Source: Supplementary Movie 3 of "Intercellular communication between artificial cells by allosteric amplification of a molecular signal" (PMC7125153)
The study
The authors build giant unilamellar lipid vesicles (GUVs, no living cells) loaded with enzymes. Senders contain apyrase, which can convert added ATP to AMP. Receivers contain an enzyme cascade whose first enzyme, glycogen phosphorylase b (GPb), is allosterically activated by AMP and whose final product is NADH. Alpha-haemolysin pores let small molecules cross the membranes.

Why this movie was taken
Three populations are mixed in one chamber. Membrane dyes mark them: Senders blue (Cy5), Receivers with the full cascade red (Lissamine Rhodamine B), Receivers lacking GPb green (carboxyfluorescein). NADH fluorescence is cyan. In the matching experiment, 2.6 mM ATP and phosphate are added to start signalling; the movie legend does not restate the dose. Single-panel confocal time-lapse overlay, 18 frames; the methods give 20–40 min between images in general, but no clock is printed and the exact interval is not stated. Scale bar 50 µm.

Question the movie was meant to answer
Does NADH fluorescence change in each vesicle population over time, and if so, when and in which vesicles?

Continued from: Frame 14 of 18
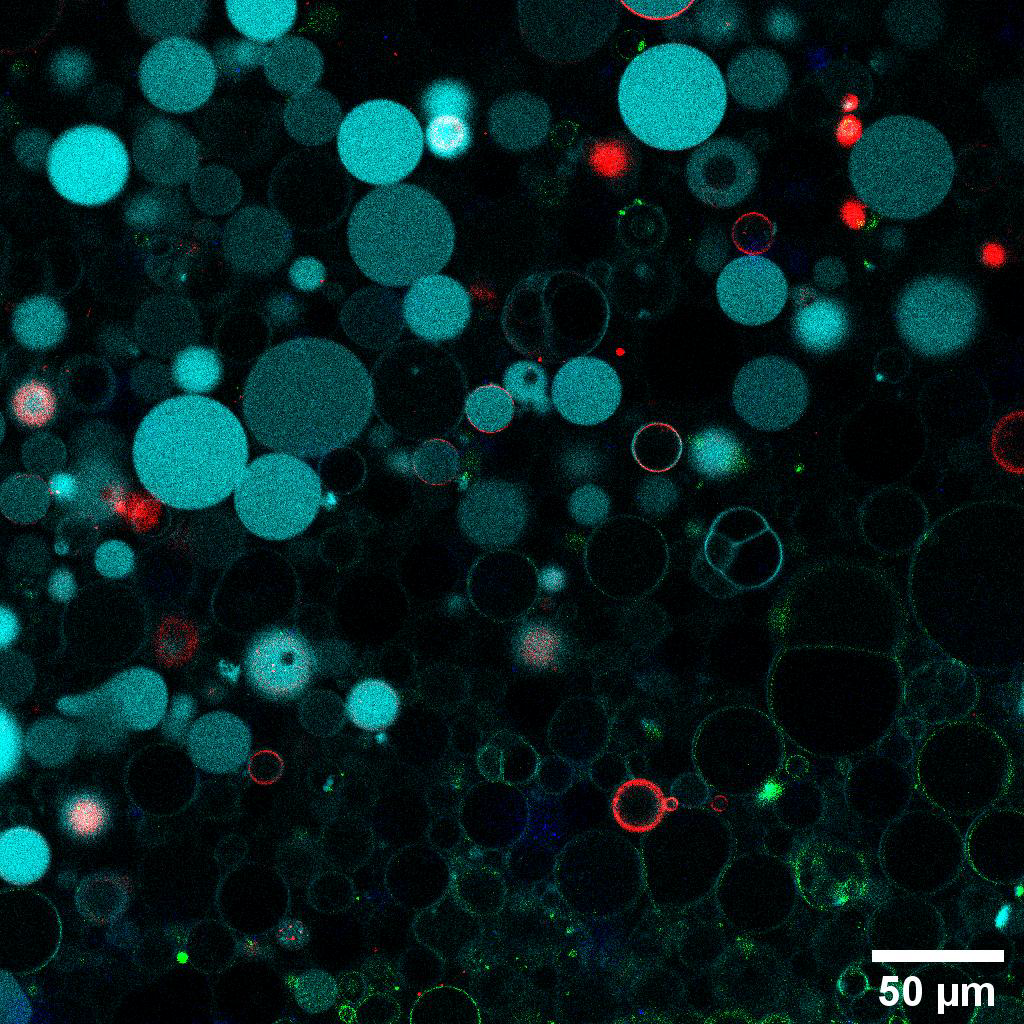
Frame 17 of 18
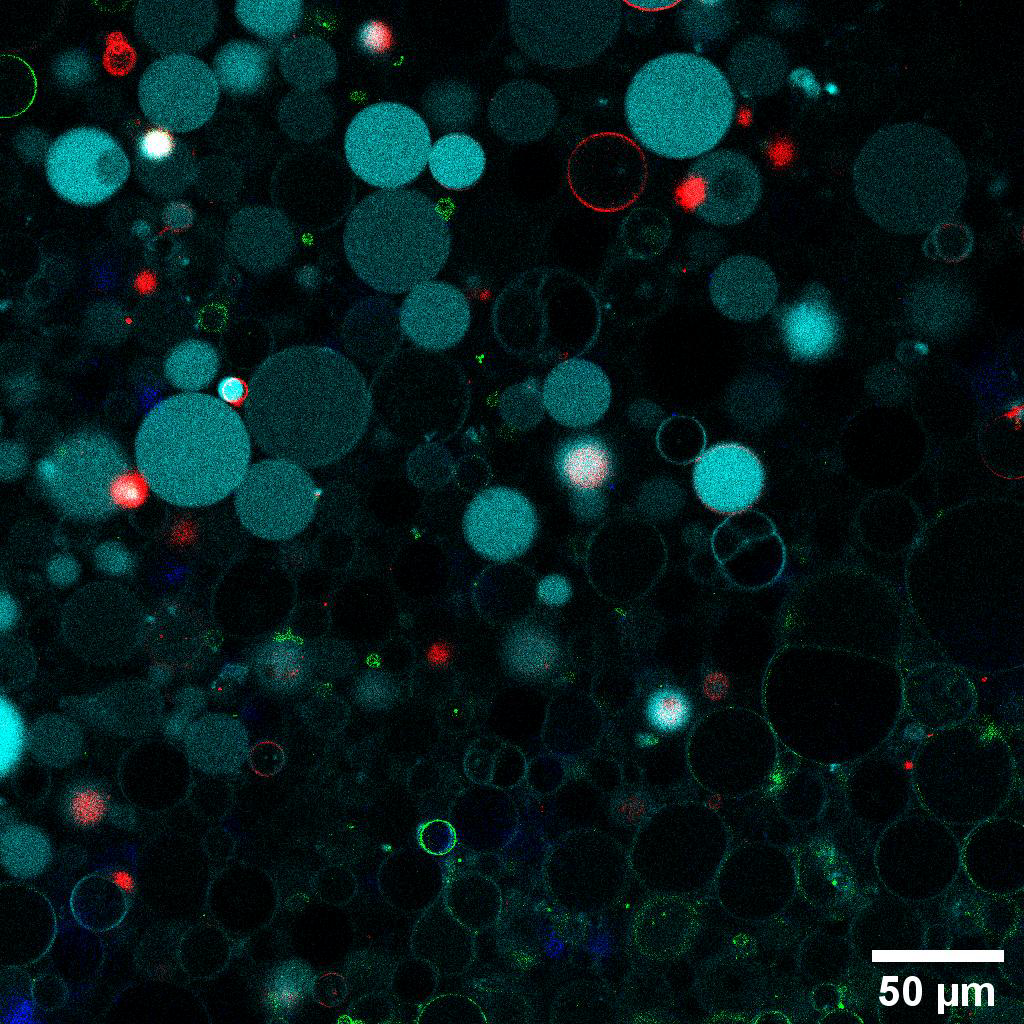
Net loss of NADH now dominates the full Receivers, including those that were holding out. The late starter in the big touching pair dims along with its larger partner and the smaller vesicle below. The Receiver near the top, which had held its level, also falls. Well-focused vesicles lose signal step by step while their outlines stay sharp, which argues against rupture.

New arrivals give photobleaching more weight than I allowed earlier. A bright Receiver that settled near the top of the Receiver-rich region fades as its rhodamine rim disappears, whereas another that has just come into focus beside the septated vesicle has both a visible rim and a bright lumen. Bleaching, pore leakage and slowing synthesis probably act together, and this movie cannot separate them. One Receiver below the pair appears brighter, but it first sharpened into focus, so continued synthesis there is uncertain.

A large rhodamine-rimmed newcomer has an almost dark lumen, so some full Receivers still hold no visible NADH. In-focus controls remain dark too, so the GPb-dependent contrast outlasts the decline.

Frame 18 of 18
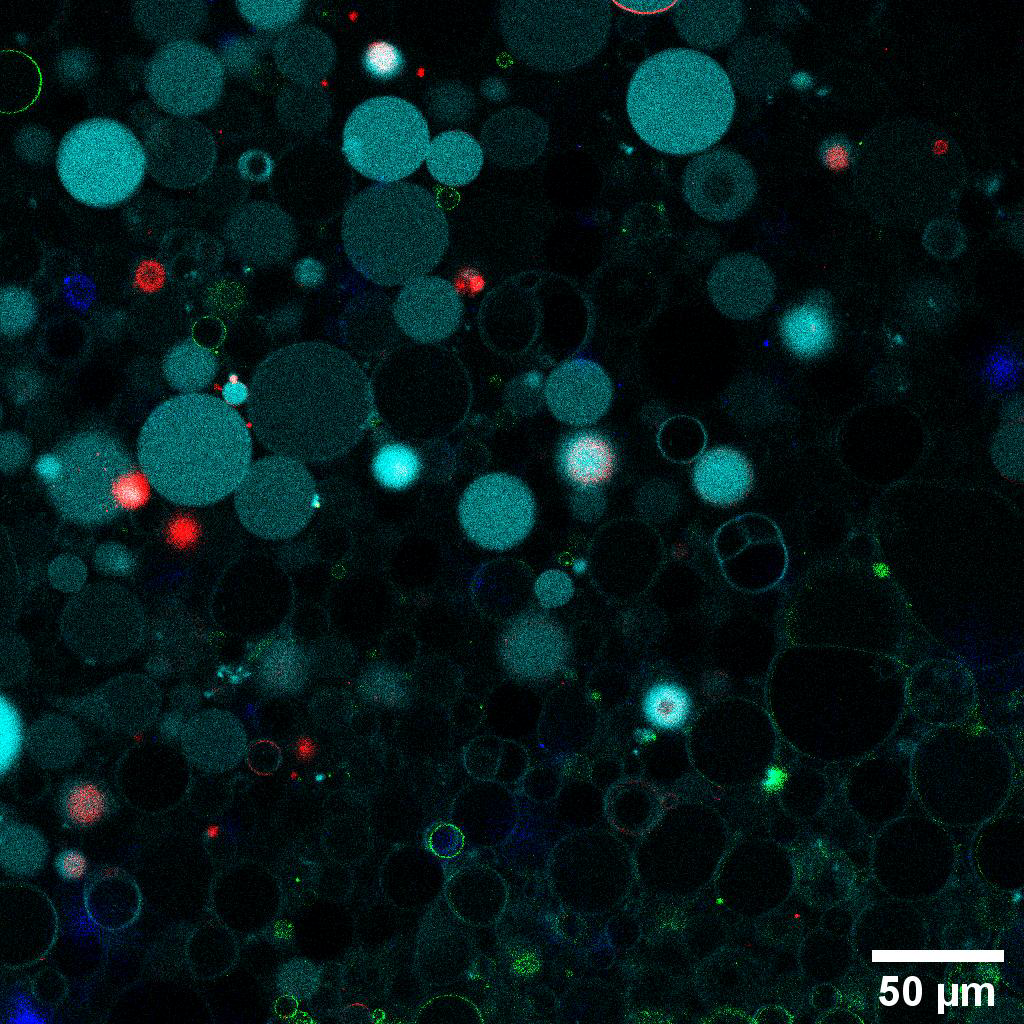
The full Receivers end the movie in slow net loss of NADH, with no clear sign of the cascade restarting. In the big touching pair and the smaller vesicle below it, all three lose a similar share, roughly a seventh to a sixth, behind sharp boundaries; the late starter stays brightest of the three. Such similar fractional losses from very different levels suggest that synthesis has largely stopped and that loss, by leakage or bleaching, now scales with what remains.

The Receiver that had just come into focus beside the septated vesicle loses most of its rhodamine rim and about a fifth of its NADH signal in one interval. This fits bleaching on top of leakage and slowing synthesis, although its smaller outline means a focal shift probably contributes. The bright, rimless arrival below the pair cannot be counted as a new activation.

A small carboxyfluorescein-rimmed control now sits against a lit Receiver yet is dark inside, a brief repeat of the local test lost when the wedged controls left focus, since it has only just arrived. Across the movie, NADH rose unevenly in full Receivers, then declined, while in-focus controls stayed largely dark. This supports GPb-dependent synthesis; AMP's role is inferred from the design.

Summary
Enzyme-loaded vesicles form a one-way signalling chain. By design, Senders turn ATP into AMP, which crosses haemolysin pores and activates GPb in full Receivers. GPb then releases glucose-1-phosphate from glycogen, and downstream enzymes use it to reduce NAD+ to NADH.

No clock is printed. If the general 20–40 min interval applies, the movie lasts about 6–11 h. Full Receivers started largely dark in frame 1. A minority held faint NADH by frame 2 (20–40 min), and more filled by frame 3. Activation was widespread by frame 5 (about 1.3–2.7 h), with late starters still filling at frame 9 (about 2.7–5.3 h) as some early responders faded. Total signal was highest around frames 10–11 (about 3–7 h). Net loss prevailed by frame 14 (about 4.3–8.7 h) and continued to frame 18. NADH leakage, slowing synthesis and photobleaching probably all contribute. In Supplementary Movie 4, where AMP is added directly, NADH keeps rising to the end although rhodamine fades strongly, so bleaching need not bring a decline, though imaging conditions may differ. In-focus controls without GPb stayed largely dark inside, supporting GPb-dependent synthesis.

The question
The movie answers this partly. NADH fluorescence clearly changes in full Receivers: near absent in frame 1, detectable in some by frames 2–3, widespread by frames 5–9, highest around frames 10–11 and mostly falling by frames 14–18. Timing varies between vesicles, and real times are uncertain. Receivers lacking GPb show no comparable lumen signal: well-outlined ones stay at a few per cent of the display range, while many full Receivers reach 40–90%. The controls wedged among lit Receivers (frames 3–7) are the best local evidence; a small one touching a lit Receiver in frame 18 had only just arrived. Recognisable Senders were dark inside in the early frames, but Cy5 bleaches, so their later behaviour is largely unresolved. Fading dyes and vesicle movement leave some late bright vesicles unassigned. Without a condition lacking ATP or Senders, AMP dependence is not tested here. Supplementary Movie 4 shows Receivers lighting up, again one by one, when AMP and phosphate are supplied directly, so staggered onset does not require Senders.

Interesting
1. Touching full Receivers follow different schedules. In the large pair, the late starter overtakes its partner by frame 8; the partner peaks at frame 9 and fades while the late starter peaks at frames 10–11. That larger partner also lost about 40% of its NADH in frame 6 before tripling it, and a neighbour nearly halved in frame 7 and recovered by frame 10. Uneven loading could explain the schedules and brief membrane openings the dips. I am confident of the changes, less of their causes. NADH traces with a co-loaded inert dye would separate leakage from synthesis.

2. A rhodamine-rimmed Receiver touching that pair in frame 3 appears to stay dark through frame 18. It may lack pores, so AMP cannot enter, or lack an enzyme. Its identity is fairly secure from position, though its rim fades. Adding a small pore-permeable dye, or encapsulating AMP, would separate the two.

3. The septated vesicle stays largely dark inside but carries NADH-channel signal along its outer membrane and internal walls. This is already clear by frames 5–7, outlasts the rhodamine rim and then weakens, to roughly half by frame 18. It could be membrane-associated material or fluorescent lipid products, and probably not free NADH; simple rhodamine bleed-through is unlikely because it persists after that dye fades. I am sure of the location only. Emission spectra and vesicles without dye or NAD+ would test this.

